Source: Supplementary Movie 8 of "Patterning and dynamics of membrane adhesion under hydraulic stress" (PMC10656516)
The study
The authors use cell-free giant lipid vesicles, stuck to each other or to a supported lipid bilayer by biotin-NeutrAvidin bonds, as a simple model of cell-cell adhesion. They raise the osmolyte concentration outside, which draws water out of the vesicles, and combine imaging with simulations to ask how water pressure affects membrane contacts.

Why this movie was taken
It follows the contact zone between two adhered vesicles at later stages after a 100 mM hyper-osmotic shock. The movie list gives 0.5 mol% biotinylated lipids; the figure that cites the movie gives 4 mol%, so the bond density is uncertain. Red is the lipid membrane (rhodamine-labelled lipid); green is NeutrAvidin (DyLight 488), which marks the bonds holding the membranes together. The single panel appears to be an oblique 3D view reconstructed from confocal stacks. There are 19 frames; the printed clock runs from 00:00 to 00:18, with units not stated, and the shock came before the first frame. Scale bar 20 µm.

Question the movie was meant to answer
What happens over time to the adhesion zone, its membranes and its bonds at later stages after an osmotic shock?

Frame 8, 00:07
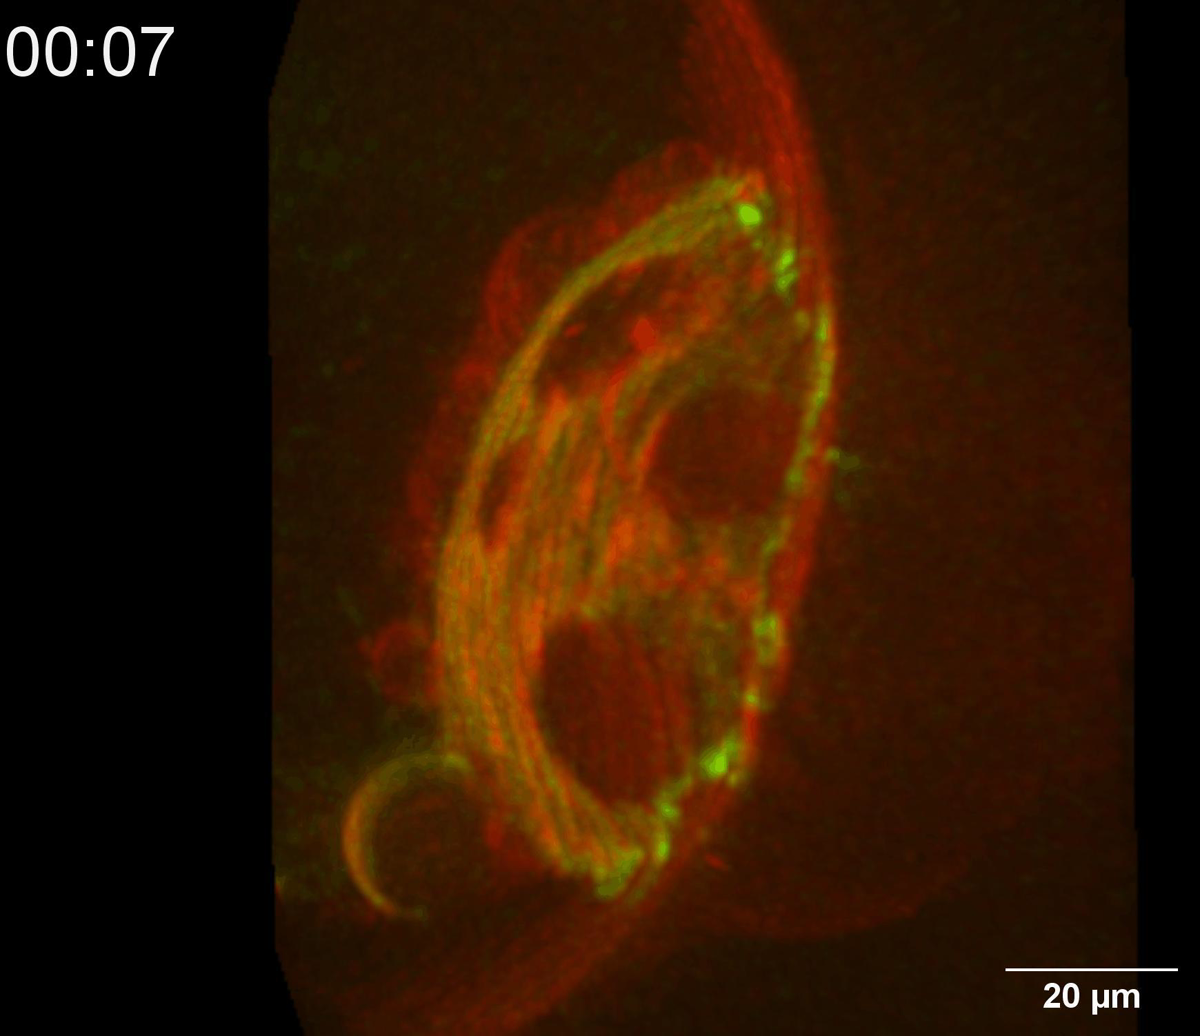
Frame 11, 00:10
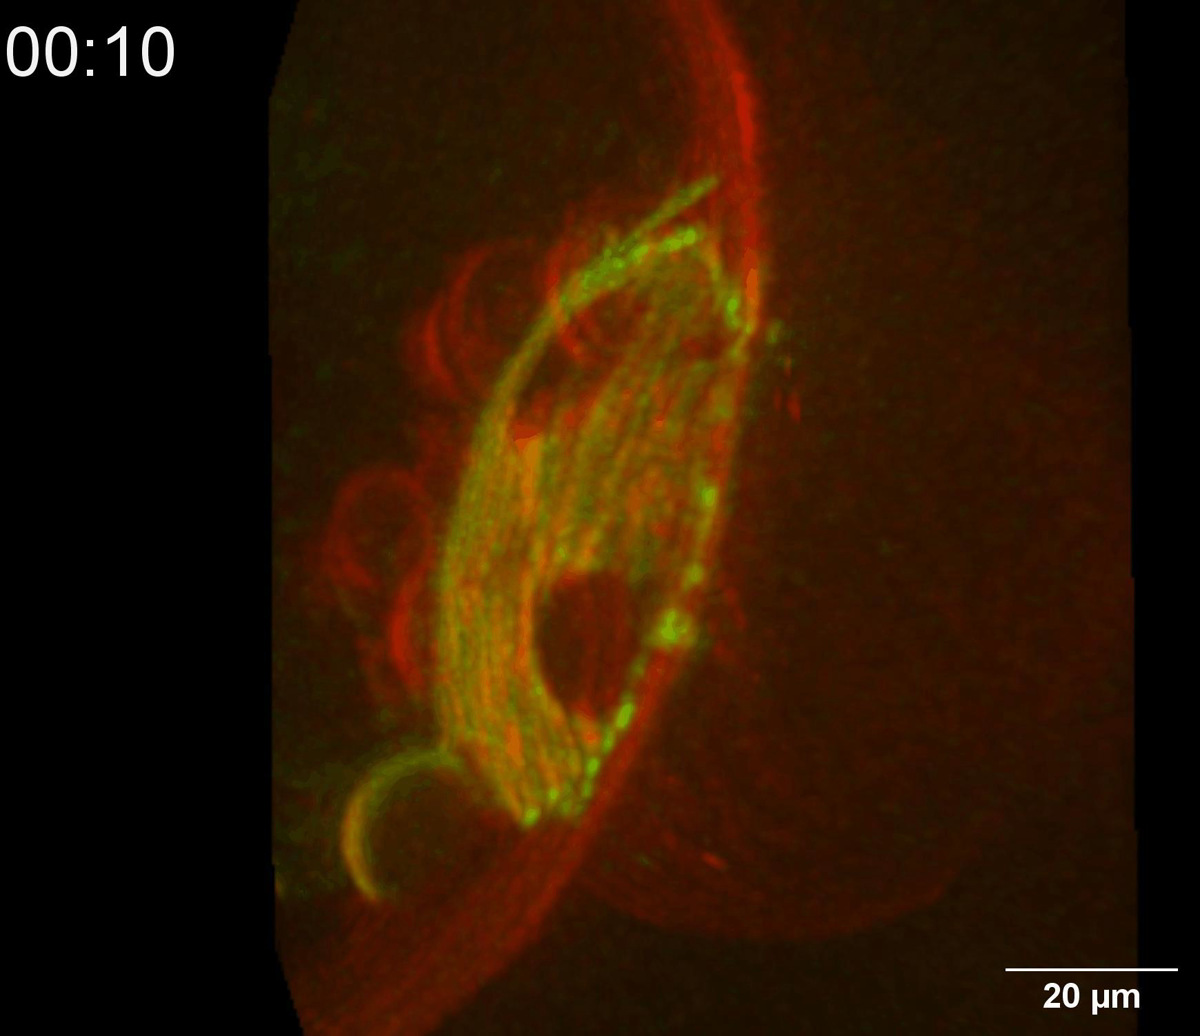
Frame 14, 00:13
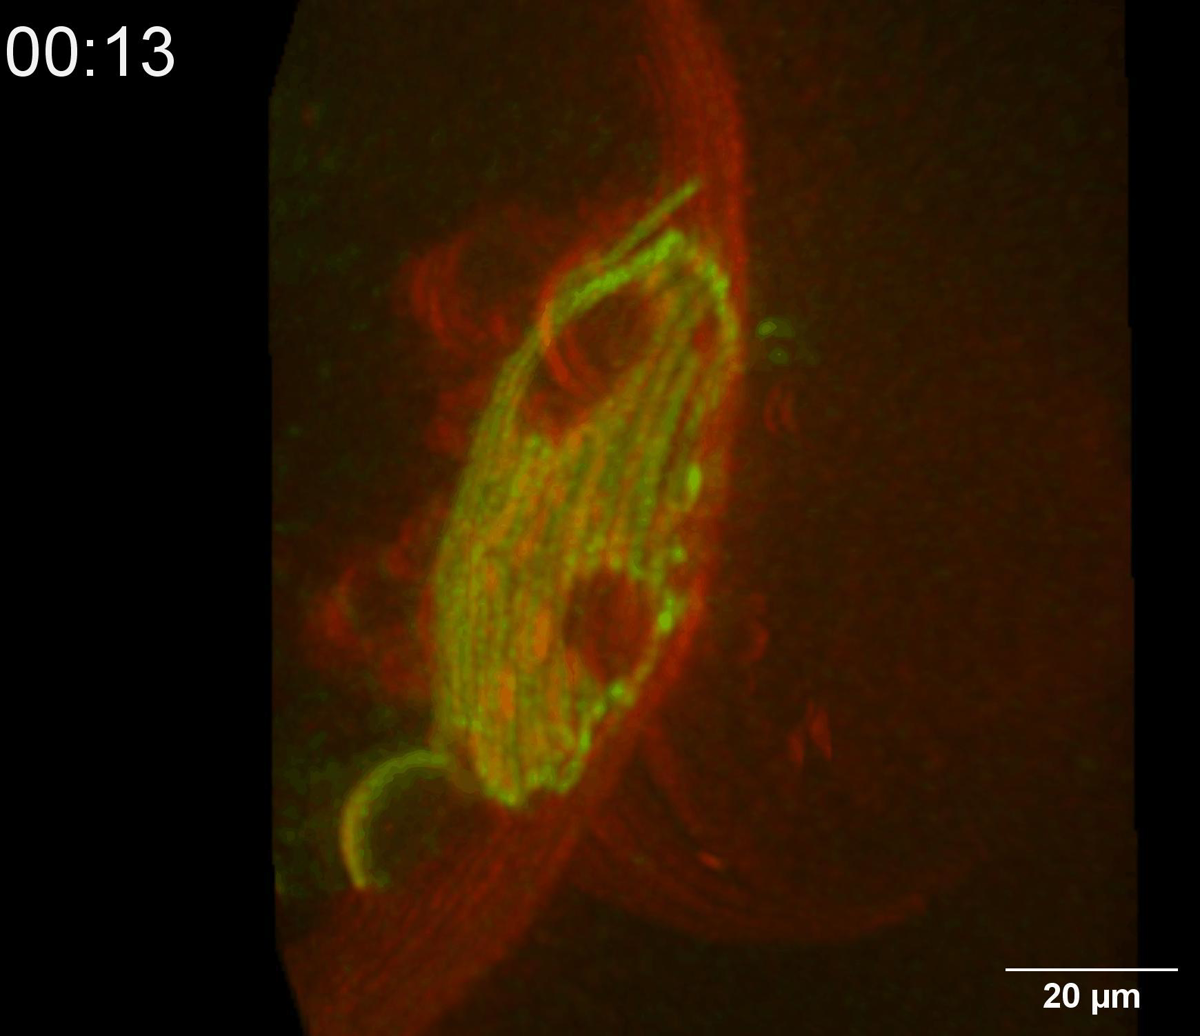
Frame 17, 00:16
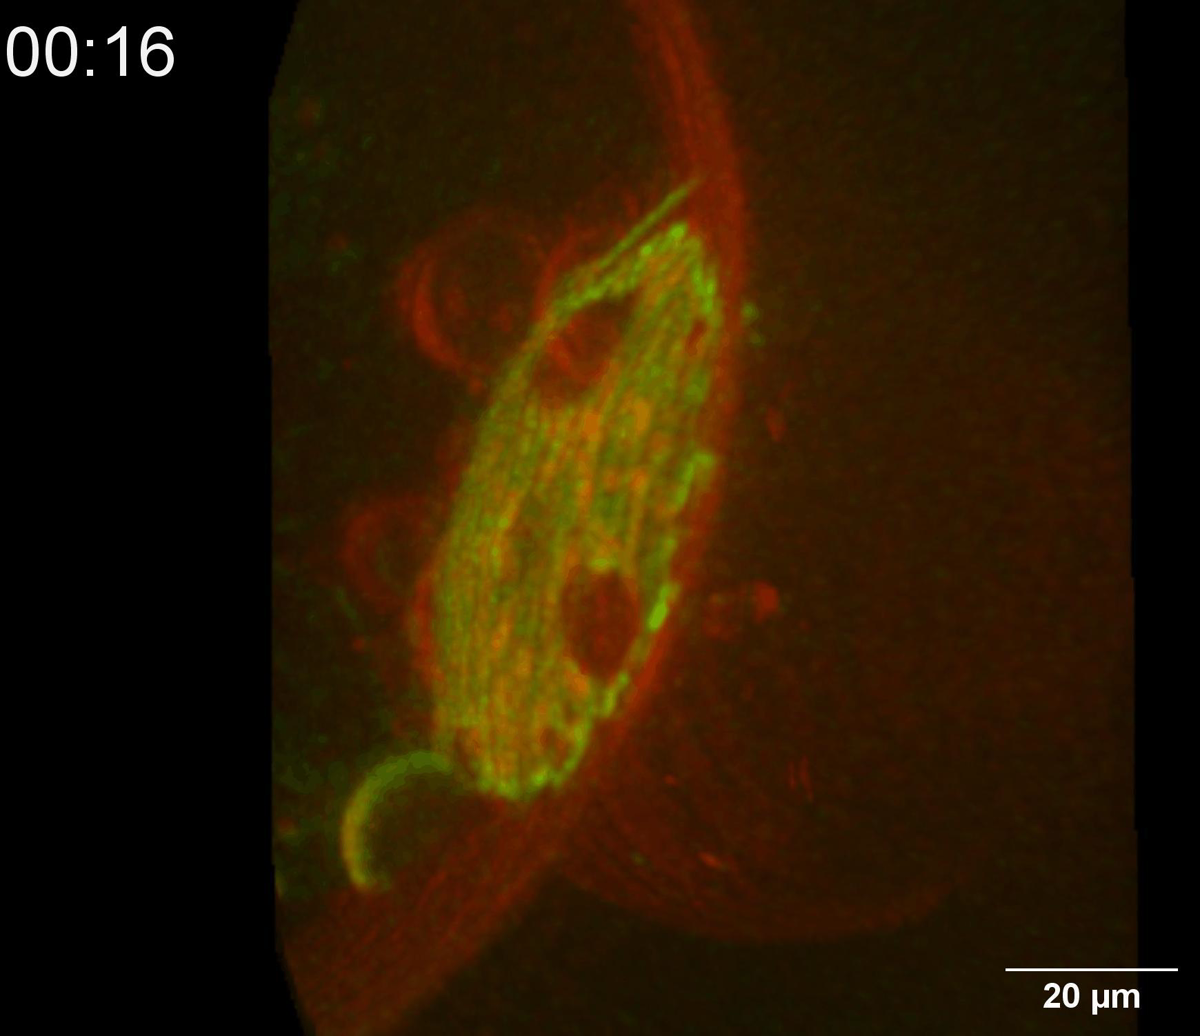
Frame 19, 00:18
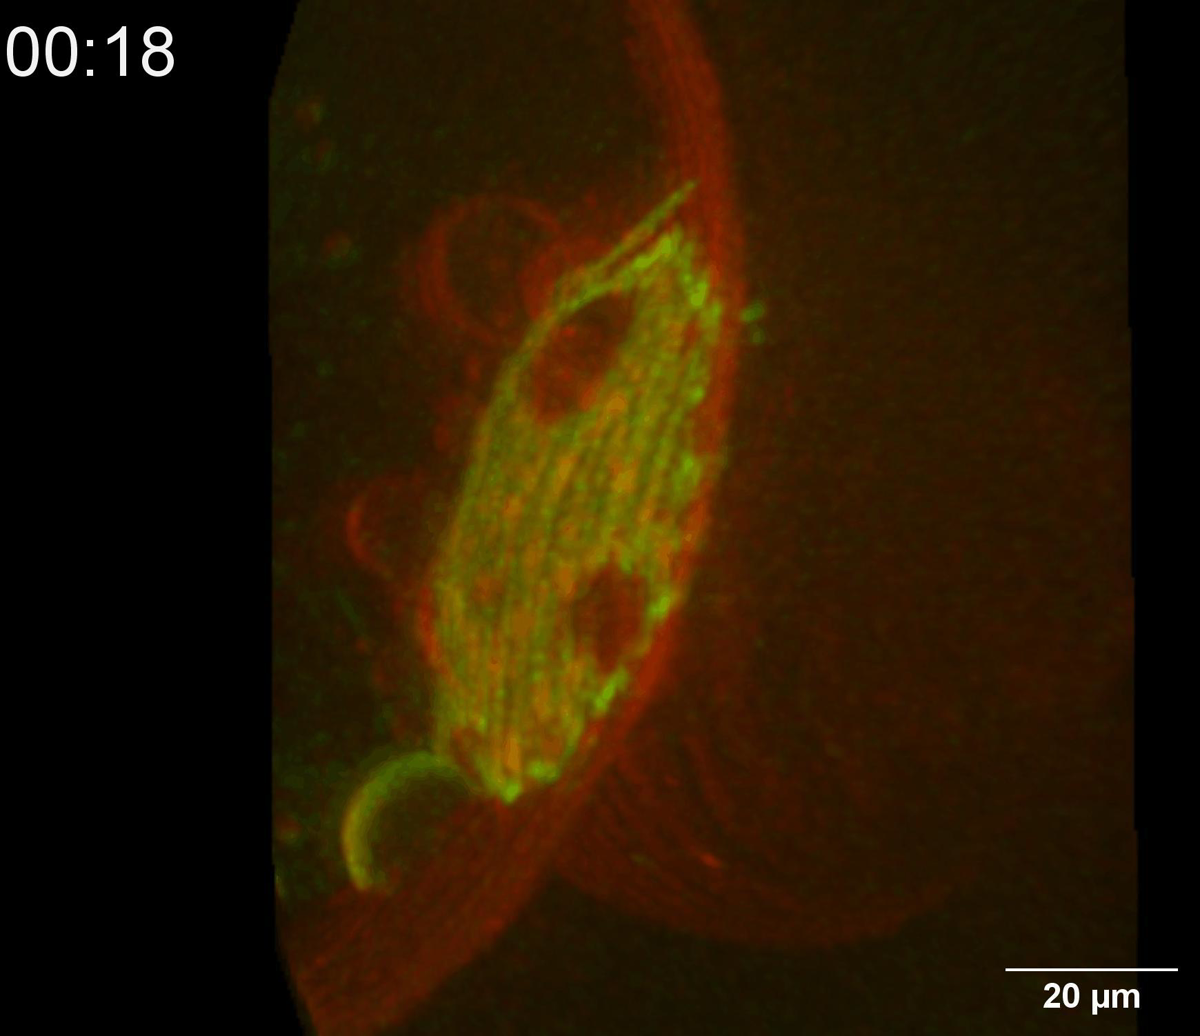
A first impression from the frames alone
A lipid protrusion appears repeatedly at one rim site, beside a bright NeutrAvidin cluster and the shrinking pocket. Seen: a small lipid blob sits outside the belt at 00:08. At 00:11 an elongated lipid structure about 12 µm long extends from beside an especially bright NeutrAvidin cluster. It is gone at 00:12, when the pocket is narrowest. A faint curved piece returns at 00:13, and lipid loops or blobs appear at nearly the same place from 00:14 to 00:16, then are absent at 00:17-00:18. The earlier notes treated the 00:11 structure as a single event; the recurrence suggests a persistent weak or anchored site. Inference: slack membrane, perhaps with pocket water, is expelled episodically through a neck or tubule there. A moving tether sampled only at some stack times is an alternative.

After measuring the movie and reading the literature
A floppy lipid bud flickers beside one rim
In one pair of stuck lipid vesicles losing water, membrane pieces appear in 7 of 11 late scans beside one stretch of the contact rim; they may be a moving bud or tube of slack membrane, but whether they are attached, or push out water from the nearby pocket, could not be tested.

What cannot be tested comes first. The rendered movie has no z-stacks or fluid dye, so a neck, a single continuing object, and expelled cleft water are all beyond it.

What is seen: in one vesicle pair, red membrane pieces lie outside the NeutrAvidin rim near the last lower pocket in 7 of 11 late frames (9, 11, 12, 14-17), peaking at 7 to 20 times the noise, and are essentially absent in frames 10, 13, 18 and 19. The largest reaches about 12 um. They carry no extra NeutrAvidin signal, and no splice or brightness jump explains them.

The site is not clearly special. The pieces spread over 7.6 um, a second red object recurs about 23 um away in 8 of 8 frames, and streaks lie far from the rim. The bright bond cluster stays whether or not the pieces are there, and other clusters have none. In Movie 7, the one comparable recording, no informative rim sector held red objects in more than 5 of 29 frames, so recurrence is 0 of 1, though mobile red squiggles are common there.

Timing with the pocket is unresolved. Most correlations are weak, but two lean toward a link: protrusion change against pocket change, rho -0.58, p=0.099, and protrusion size against pocket loss from the second outline, rho -0.57, p=0.11. The first vanishes after frame 12 and the other area measure gives rho -0.15. I count this neither for nor against the first reader's expulsion idea. Frame 13 shows a small dip in pocket width, but not the minimum.

The likeliest reading, at about 55%, is a floppy bud or short tubule of slack membrane, sampled at some scan times. A red bridge to the rim beat all controls in 3 of 6 frames, narrowly in two of them; it did not in the other three. Free small vesicles (27%) remain a serious rival.

The source paper reports pockets becoming bud pairs, possibly with necks, amid strong fluctuations, and Fig. 5b-ii shows buds on both sides. Fig. 4e shows coalescence and discharge, Fig. 1b blisters. None shows a flickering rim protrusion. Deflation tubes and buds are well known elsewhere, though uncharged vesicles in one of those studies showed no inward preference. What is left as new is one intermittent rim structure in one pair: a small new example of a known kind.

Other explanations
1. Free small vesicles or debris (about 27%). For: streaks away from the rim, a second recurring object, abundant squiggles in Movie 7, no bridge in 3 of 6 frames. Against: present in 6 of 7 frames 11-17 within 7.6 um; bridge in frame 12. 
2. Episodic expulsion of membrane and pocket water, the first reader's idea (about 10%). For: near the pocket; largest object coincides with a large pocket loss at frame 12; leaning trends rho -0.58 (p=0.099) and -0.57 (p=0.11). Against: none significant; the a check trend vanishes after frame 12; rho -0.15 for the other area measure. No fluid marker, so not testable. 
3. Far-side bud of the pocket itself, seen across the rim in the oblique view (about 8%). For: Fig. 5b-ii. Against: the pocket remains when the object is absent (frames 13, 18, 19).

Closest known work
Nearest: PMC10656516 (source, opened): same system, bud pairs, necks, fluctuations; left as new is only the intermittent appearance near one rim stretch in one vesicle pair. PMC6081385 (opened, passages): deflated charged electroformed vesicles grow inward nanotubes; not adhered, and pure DOPC showed no inward preference, which limits its bearing on these vesicles. PMC12550850 (opened, passages): says deflation often causes tubulation and budding and excluded adhered vesicles with tubules; weak depletion adhesion, no bonds. PMC6465328 (search result only, not opened): review of deflated vesicle shapes.

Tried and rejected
Green-edge belt detection failed in early frames and a low threshold flagged nearly every site; replaced by a rim fit. Pocket segmentations in checks merged holes and were dropped; watershed outlines fit better but include bits of the belt in frames 16 and 18. A first Movie 7 sector script gave no output; rerun in a check. The Movie 7 squiggle count is noisy: 2-11 in frames 1-21, 9-18 of them in most later frames, and includes other vesicles. Literature searches found no closer case.

